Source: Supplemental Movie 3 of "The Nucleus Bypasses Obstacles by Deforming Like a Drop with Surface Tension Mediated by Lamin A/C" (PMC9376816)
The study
The authors ask how the nucleus of a migrating cell copes with slender obstacles, and what the nuclear lamina protein lamin A/C contributes. Most experiments use cultured cells on arrays of thin vertical microposts; others use cells in fibrous collagen gels.

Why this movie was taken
It extends the micropost work to a 3D fibrous environment. NIH 3T3 mouse fibroblasts stably expressing GFP-BAF (green), a marker of the nuclear envelope that also accumulates locally where the envelope ruptures, were seeded on low-density rat tail collagen I gels and incubated overnight before imaging. Collagen fibres (red, about 0.4 µm in diameter) are labelled with Alexa Fluor 594 NHS ester dye. The matrix metalloproteinase inhibitor GM6001 was added to limit fibre degradation. Lamin A/C was not manipulated. Time-lapse confocal imaging; four panels (2 x 2) show separate examples. The printed clock runs from 0 to 230 min over 24 frames, about 10 min apart if evenly spaced. Scale bar 5 µm.

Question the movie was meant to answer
What happens to the shape and position of the nucleus when it meets collagen fibres?

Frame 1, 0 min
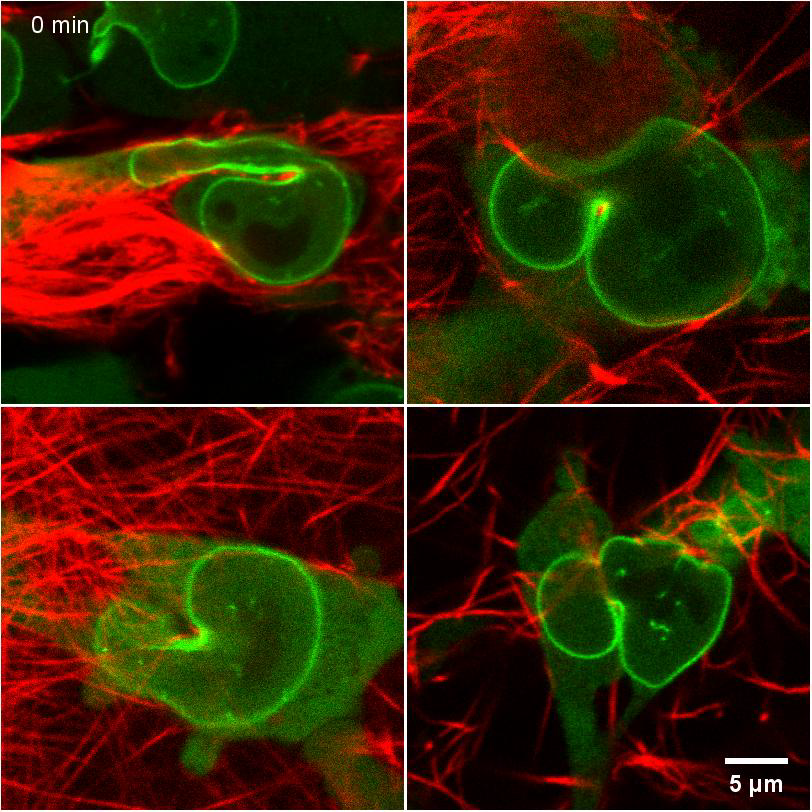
Each fibroblast here is moving its largest and stiffest organelle through a mesh of thin collagen fibres. Actomyosin contraction and cytoskeletal links to the envelope drive the nucleus forward, while the lamina, lamin A/C included, and the chromatin beneath resist deformation. GM6001 limits collagen cleavage, so a fibre in the way must be bent, pushed aside, bypassed or accommodated by the nucleus. The experiment asks which of these happens, and whether the envelope stays intact. GFP-BAF binds DNA and inner-membrane proteins, outlining the envelope, and would concentrate where a rupture exposes chromatin.

The nuclei are already deeply deformed, so first contact came before the movie. In the upper-left cell the nucleus is folded like a hairpin, with collagen along the cleft and at its tip. The upper-right and lower-left nuclei have sharp indentations ending at collagen, and the lower-right nucleus appears as two closely apposed lobes, possibly joined outside this optical section. Away from the clefts the outlines are mostly smooth and rounded, so the deformation is local. GFP-BAF is brighter at the cleft tips, but two envelope layers folded together would also look bright, so this alone does not show rupture. Short intranuclear BAF structures are probably envelope infoldings.

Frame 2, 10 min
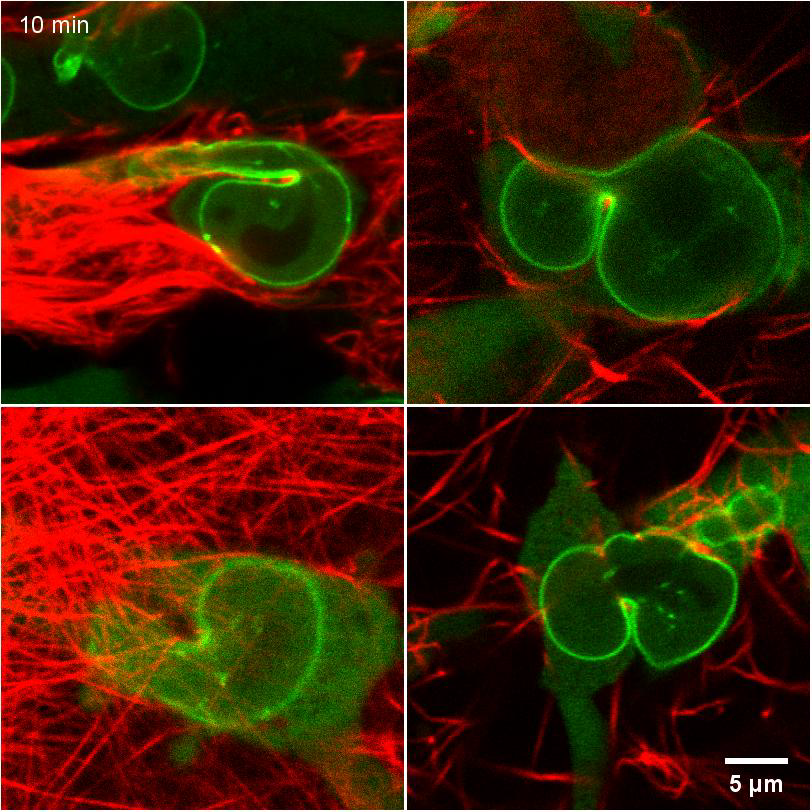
The nuclei keep their clefts over these ten minutes, so collagen-bound indentation looks like a sustained state rather than a brief collision. The upper-left hairpin stays folded around its fibre, and the upper-right nucleus shifts by about 1 µm while its cleft still ends at collagen. Continued cytoskeletal pulling or pushing against a restrained patch of envelope probably maintains these shapes, with the fibre and cleft shifting together.

The lower-right nucleus changes most. Its pointed near lobe draws its end in by about 2 µm, and its two main lobes now join through a broad bridge, supporting the earlier suggestion that they belong to one nucleus. Smaller envelope-lined lobes have also come into view among nearby fibres. They could be protrusions of this nucleus, filled as the pointed end withdraws, or separate nuclear fragments; a change in focal plane could account for both the bridge and their appearance.

GFP-BAF remains concentrated at cleft tips without a clear new burst, so these images give no clear sign of fresh rupture. The denser collagen and fainter envelope in the lower-left cell probably reflect focus, not remodelling.

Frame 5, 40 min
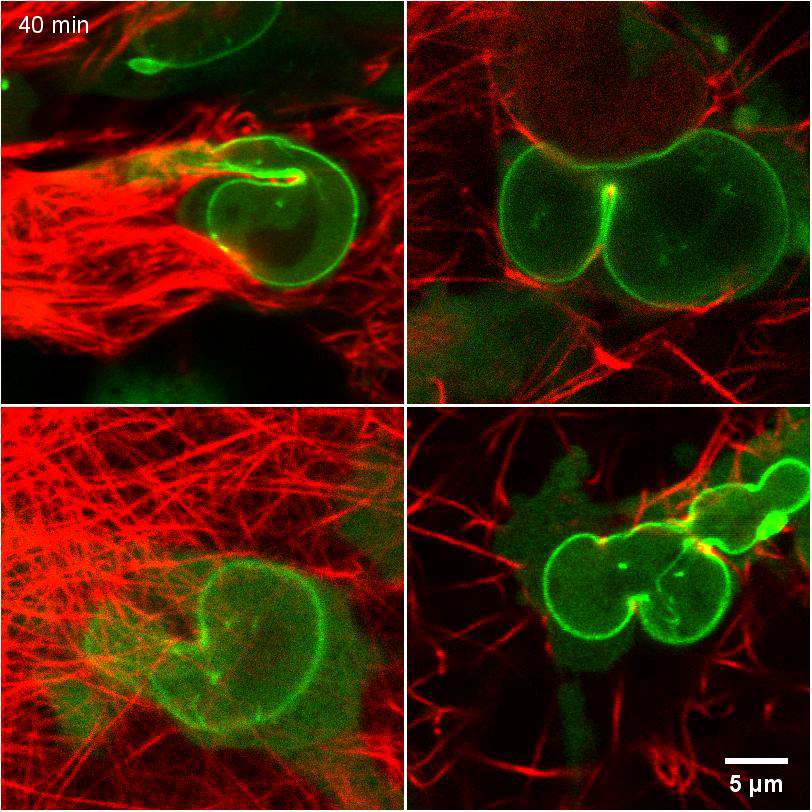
The lower-right nucleus is moving volume past the fibres that indent it. The lobes beyond the fibres swell over these 30 minutes while the near right-hand lobe shrinks, which favours protrusions of one nucleus over the separate fragments considered earlier. Cytoskeletal force and nuclear pressure probably squeeze contents through the gap, although nuclear movement through the optical section could contribute.

A compact GFP-BAF focus appears on the far lobes' flank by 20 min, then persists and enlarges. Unlike the bright cleft tips, it is not an obvious double layer of envelope, so local rupture with BAF binding exposed chromatin is plausible; a small, tightly folded bleb could look similar. A thin BAF-lined strand crosses the near lobe between the opposing collagen contacts, probably an envelope fold or channel.

A fifth nucleus, beside the upper-left cell, trails a BAF-bright tail among collagen. At 30 min a fine BAF thread runs about 5 µm from this tail to a compact BAF-bright rod in a neighbouring cell, and the two then draw apart. The thread could be a chromatin bridge between the two nuclei, or a drawn-out nuclear tail with a torn-off fragment.

The main four nuclei keep their clefts. The upper-left hairpin's thin arm looks shorter, perhaps retracting into the main body or leaving focus.

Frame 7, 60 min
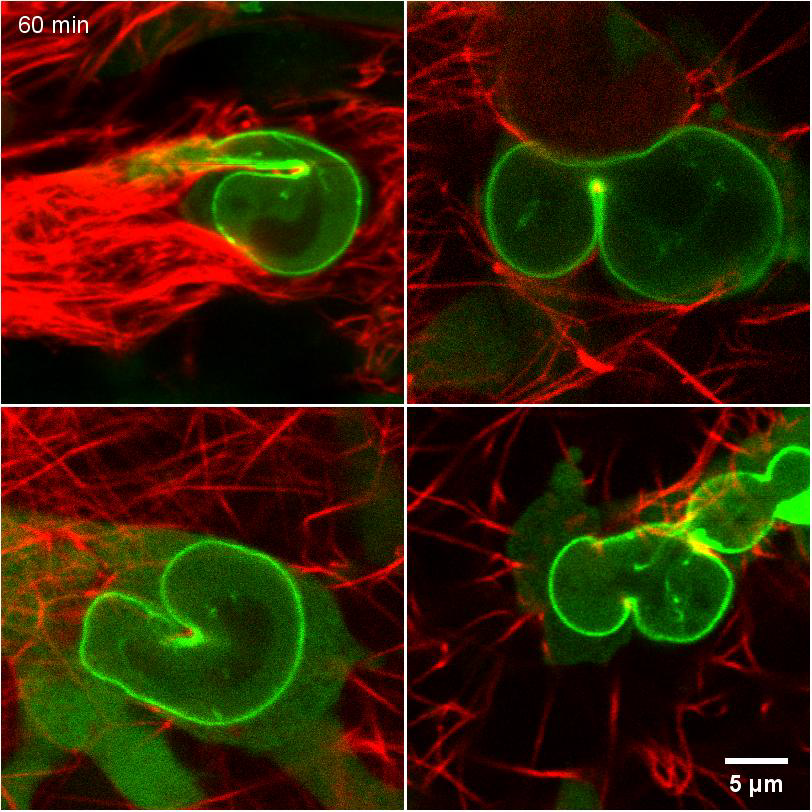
The lower-right nucleus now gives its strongest sign of envelope failure. The GFP-BAF focus beside the far lobes grows into a much brighter mass at the edge of the field, still outside the smooth envelope outline. BAF binding chromatin that has herniated through a rupture fits this growth better than a tightly folded bleb does, though a folded bleb is not excluded. A smaller BAF-bright patch also gathers where the nucleus is pinched by collagen, probably crumpled envelope. The near lobes barely change in size, so transfer past the fibres has slowed. The strand across the near lobe has broken into short segments, making a lasting channel less likely than a fold passing through focus.

The lower-left nucleus proves to be bent almost into a U, with collagen at the cleft tip. Its second arm comes into view as the overlying collagen thins and the envelope sharpens, supporting the focus explanation given earlier. The upper lobe's leading edge moves about 3.5 µm past the fibre in these 20 minutes and now overhangs the cleft; the change of plane may exaggerate this.

The upper-right lobes press more closely together while a bridge about 2 µm wide still joins them. The upper-left hairpin holds, without a new BAF burst.

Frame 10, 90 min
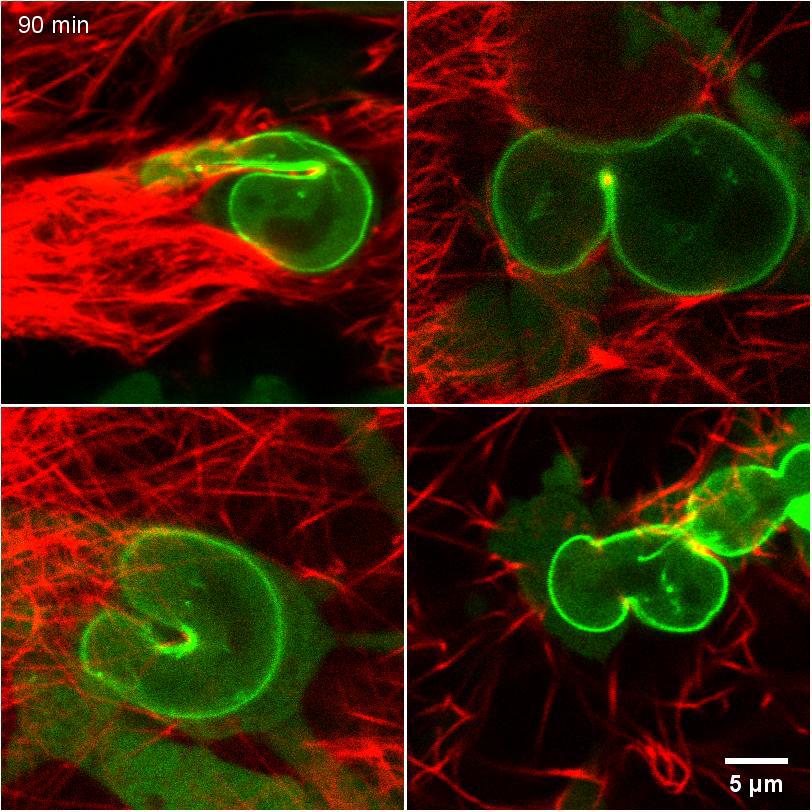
The lower-left nucleus is draping itself around a collagen obstacle. Its overhanging lobe extends about 3 µm past the fibre and the far side of the nucleus follows by roughly 1.5 µm, both gradually, while the cleft tip barely moves. The fibre therefore behaves as a restraint: the nucleus advances by local flow around it, probably pulled by cytoskeletal forces. A lower focal plane or rotation could exaggerate the change, since collagen overlies the arms again by 90 min.

The upper-left nucleus shifts by about 1 µm, but the dense collagen bundle shifts with it by as much, so this is shared displacement and the hairpin makes no headway against its fibres. A small GFP-BAF spot appears on its thin arm at 80 min and persists; a tiny rupture or a fold would both fit. The upper-right nucleus also shifts about 1 µm together with the collagen below it, without splitting.

In the lower-right nucleus, the bright BAF mass persists without further visible growth, and the near lobes shrink only slightly. Its strand now reaches the collagen contact, favouring an envelope fold anchored there.

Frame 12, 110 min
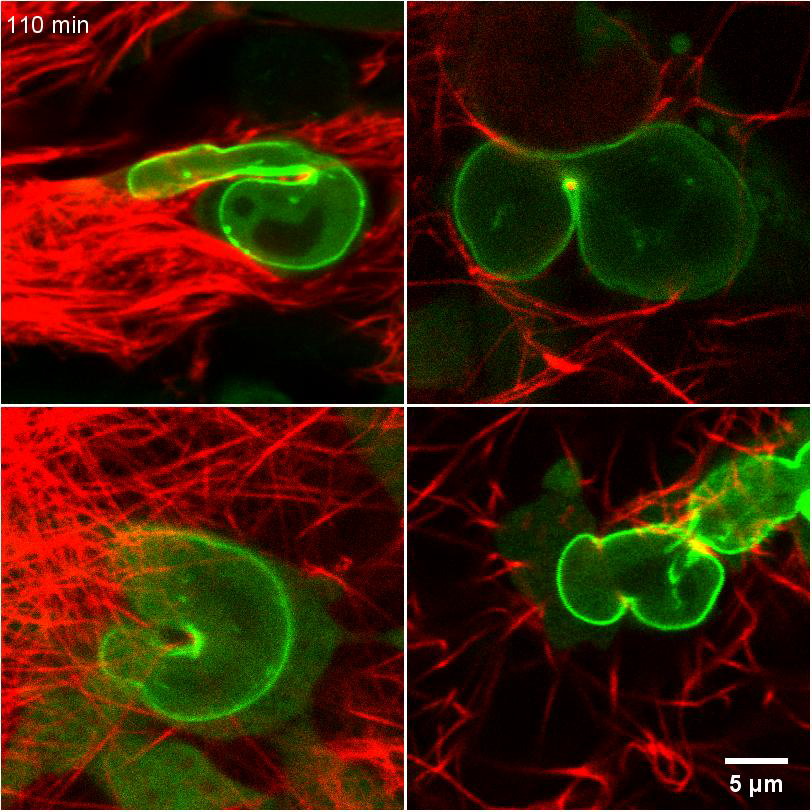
The lower-left nucleus keeps working around its fibre. Its overhanging upper lobe extends another 0.9 µm or so, even though the cleft tip and surrounding collagen drift about 0.5–0.7 µm the opposite way, so the lobe is still being drawn past the restraint. The far side shifts about 0.7 µm with that drift, so its earlier advance has stopped. The lower arm's end draws in by about 1.4 µm; contents may be leaving that arm, or its end may be tilting out of focus.

The upper-right nucleus shifts about 3 µm in one step, but nearby collagen jumps with it, so this is displacement of the whole field, not nuclear migration. Collagen has sat at the BAF-bright cleft tip throughout, and the new plane shows a fibre running to it, directly supporting a fibre as the obstacle. The bridge still holds.

The upper-left thin arm is now sharply outlined to a rounded end, so its earlier apparent shortening was largely loss of focus. Its BAF spot now lies within that outline, favouring a fold over rupture.

In the lower-right cell, the near lobes shorten by about 1 µm toward the far lobes, consistent with slow passage. Their BAF strand still converges on the collagen contact. The bright BAF mass is being carried out of the field.

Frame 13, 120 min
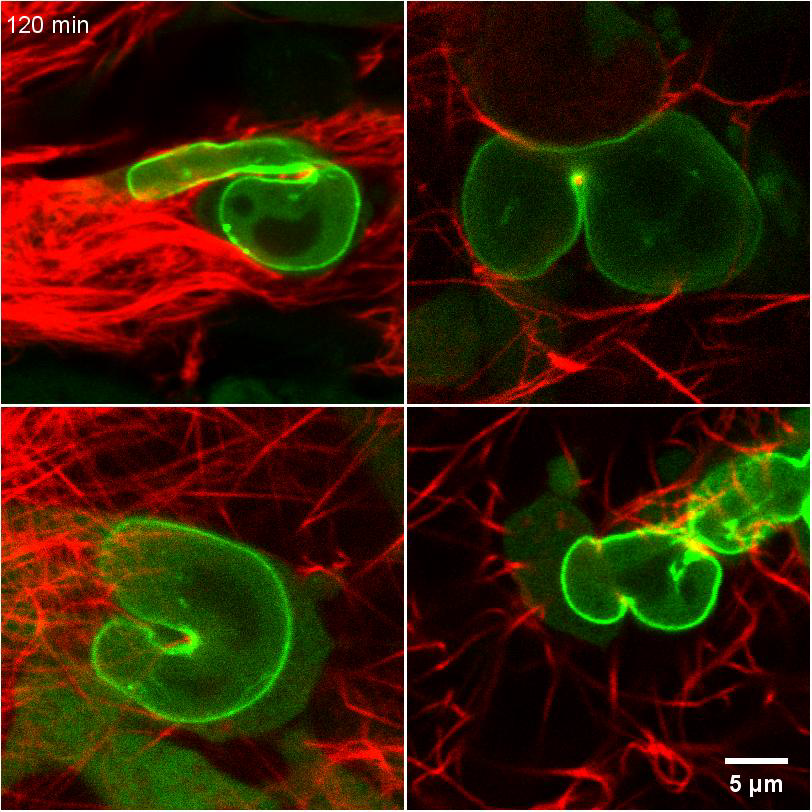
The lower-left nucleus remains hooked on its fibre, and this step is mostly a better view of that state. As the overlying collagen thins, the envelope of both arms sharpens and the cleft opens to view as a continuous channel, with collagen running in to its BAF-bright tip. The tip and the far side of the nucleus barely move, while the upper lobe's edge reaches about 0.7 µm farther and the lower arm's end reappears about 0.6 µm farther out. The lower arm's earlier drawing-in therefore probably owed much to focus.

The upper-right nucleus shifts by about 0.7 µm with its cleft-tip collagen, while fibres below move less, so local fibre bending is possible. Its bridge persists, about 2 µm wide.

In the lower-right cell, the BAF strand thickens and branches at the collagen contact, and a bright patch appears inside the far lobe just beyond it. Envelope crumpling at the constriction probably explains both, although rupture remains possible for the patch. Little of the bright BAF mass now remains within the field. The upper-left hairpin holds, and the BAF spot on its main body's rim persists.

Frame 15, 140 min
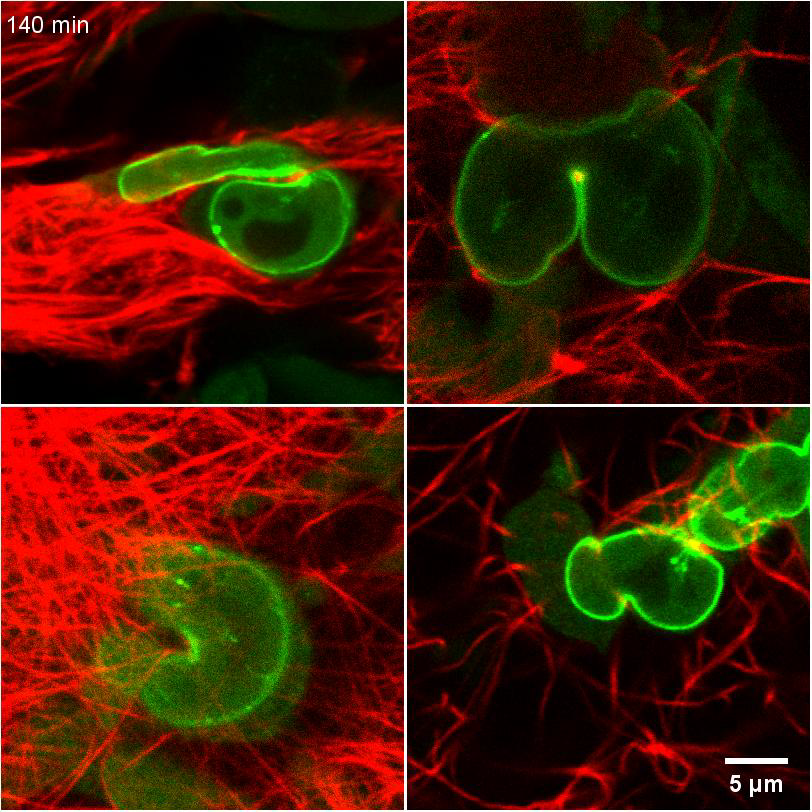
The upper-right nucleus starts to advance around its fibre without releasing it. Its BAF-bright cleft tip stays within about 0.4 µm, while the envelope facing the rounded body moves away from it, so the bridge widens from roughly 2 to 3.5 µm. About 1 µm of this comes by 130 min, before the right lobe narrows by nearly 4 µm in the last ten minutes, so the widening is not just a consequence of that narrowing. That lobe also bulges past the upper collagen contact. Contents are probably being redistributed through the bridge, though tilt or a different focal plane may explain much of the abrupt narrowing.

The lower-left cleft tip also holds. Thicker collagen and fading arms point to a different optical plane; the new BAF spots in the upper arm are probably folds, though small ruptures are possible.

In the lower-right cell, the far lobe swells and the near lobe's rear edge advances slightly, consistent with slow passage. The bright patch beyond the constriction moves about 1 µm deeper into the far lobe, so it is probably carried with the nucleus. The last of the bright BAF mass leaves the field edge, which does not demonstrate repair. The strand shortens toward the collagen contact.

The upper-left hairpin shifts about 0.8 µm together with its collagen; its rim spot moves with it.

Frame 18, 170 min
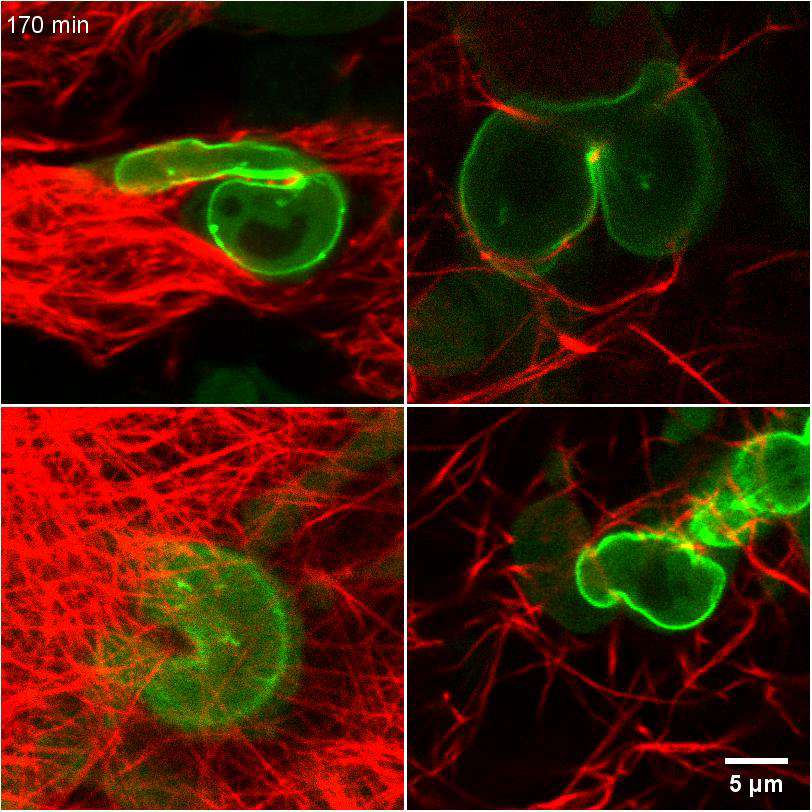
The nuclei remain held by their fibres, and the lower-right one is still creeping through. Its trailing lobe shrinks, its rear edge advancing about 0.8 µm, mostly in the last 20 min, while the larger near lobe keeps its far edge in place. Contents are probably being squeezed forward past the notch contacts. The BAF strand gives way to a sharp inward notch at the collagen contact, supporting a fold anchored there, although the far lobes' altered outlines suggest some change of plane. The bright patch within the far lobe persists and keeps its course away from the constriction.

The upper-right nucleus shifts nearly 2 µm, but a bright collagen knot below moves almost as far, so this is mainly shared displacement, not escape. Its cleft-tip fibre persists, and the bridge widens slightly further, to about 4 µm. A small knob of envelope now protrudes beside the upper collagen contact.

The upper-left hairpin barely moves. Its BAF-bright lining extends along the cleft, probably apposed envelope layers, and a spot in the thin arm persists from 150 min; rim spots come and go, arguing against progressive rupture there.

The lower-left cleft holds, its envelope obscured by collagen again.

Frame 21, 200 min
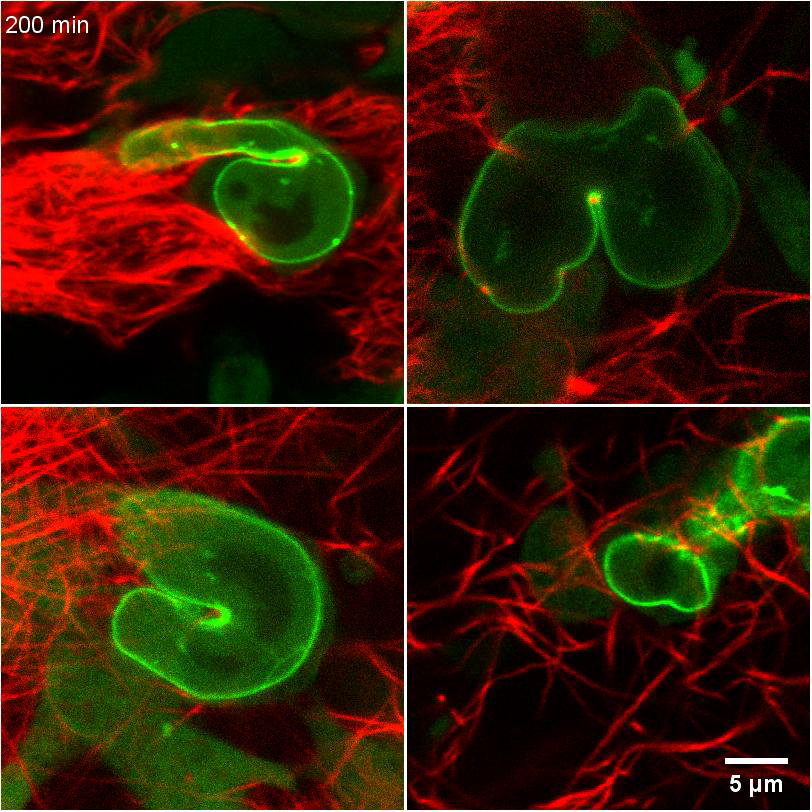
The lower-right nucleus is now passing its fibres faster. Its trailing lobe disappears by 190 min and the near part shortens from roughly 11.5 to 8.5 µm. The bright BAF streak in the far lobe moves about 2 µm onward; it can be followed back to the patch that lay beside the constriction at 120 min, so envelope material there has travelled with the nucleus. Contents are probably being pulled through the BAF-bright constricted region, although motion in depth could contribute. The streak fits a fold or herniated chromatin.

The upper-right nucleus and the collagen knot below both shift about 3 µm, so it has not escaped. Relative to its cleft tip and fibres, however, its leading side advances: the bridge widens from about 4 to 5 µm, the knob extends 1.5–2 µm farther past the upper contact, and a second bulge, notched on one side, forms near the lower one. The nucleus is probably pushing into gaps while one fibre still holds its cleft tip.

The lower-left nucleus barely changes until 190 min, then a new optical plane reveals a narrow cleft with BAF-lined envelope wrapped around collagen. Its upper-arm spots largely vanish, favouring folds over ruptures.

The upper-left hairpin's bend is now clearly continuous around its collagen-filled cleft tip.

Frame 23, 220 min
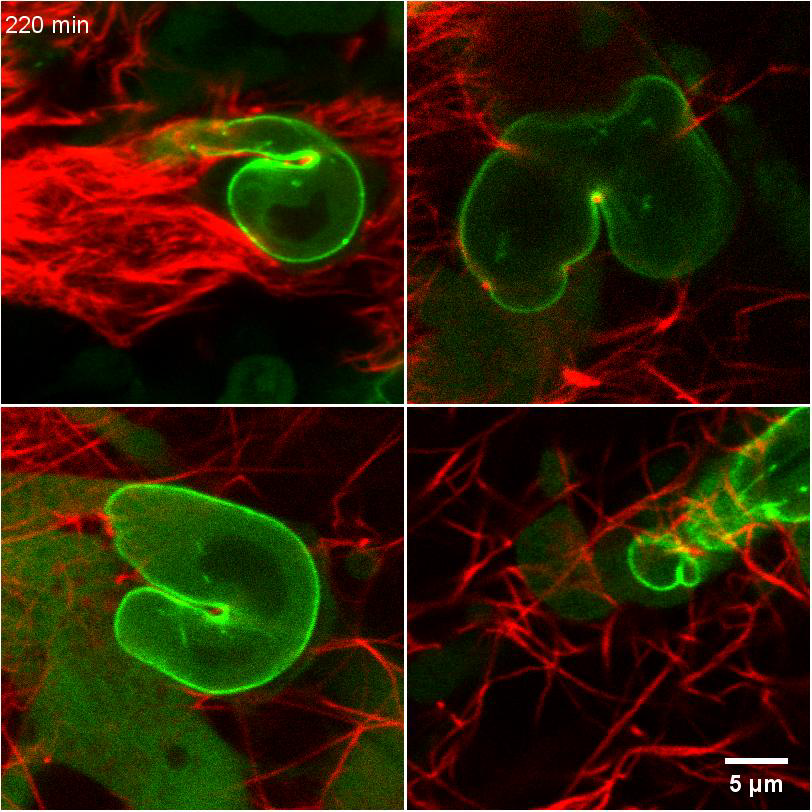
The lower-right nucleus is still drawing its tail through the fibres. Its trailing part shortens steadily from about 8.5 to 5.5 µm, while the far lobe stretches along the direction of travel, so contents are probably being pulled through the crumpled, BAF-bright constriction, although motion in depth could contribute. The notch deepens into a fold that nearly separates a small envelope-lined lobe; this section cannot show whether they remain joined.

The upper-right nucleus keeps advancing on its leading side. Its bridge widens from about 5 to nearly 6 µm and its knob extends nearly 1 µm past its fibre, while the right lobe shrinks slightly, consistent with contents shifting into that gap. Its cleft tip stays on its fibre.

In the upper-left cell, the hairpin shifts almost 1 µm, but its collagen moves more than half as far, so it gains at most about 0.3 µm on its fibres. A spot in the thin arm moves about 1.5 µm toward the bend, somewhat more than the nucleus itself, so slight arm withdrawal is possible, but the arm's fading end is also leaving focus. The cleft keeps its collagen core.

The lower-left nucleus stays hooked. Sharper focus reveals a scalloped upper-arm end beside collagen, suggesting additional local indentations, without a clear rupture focus.

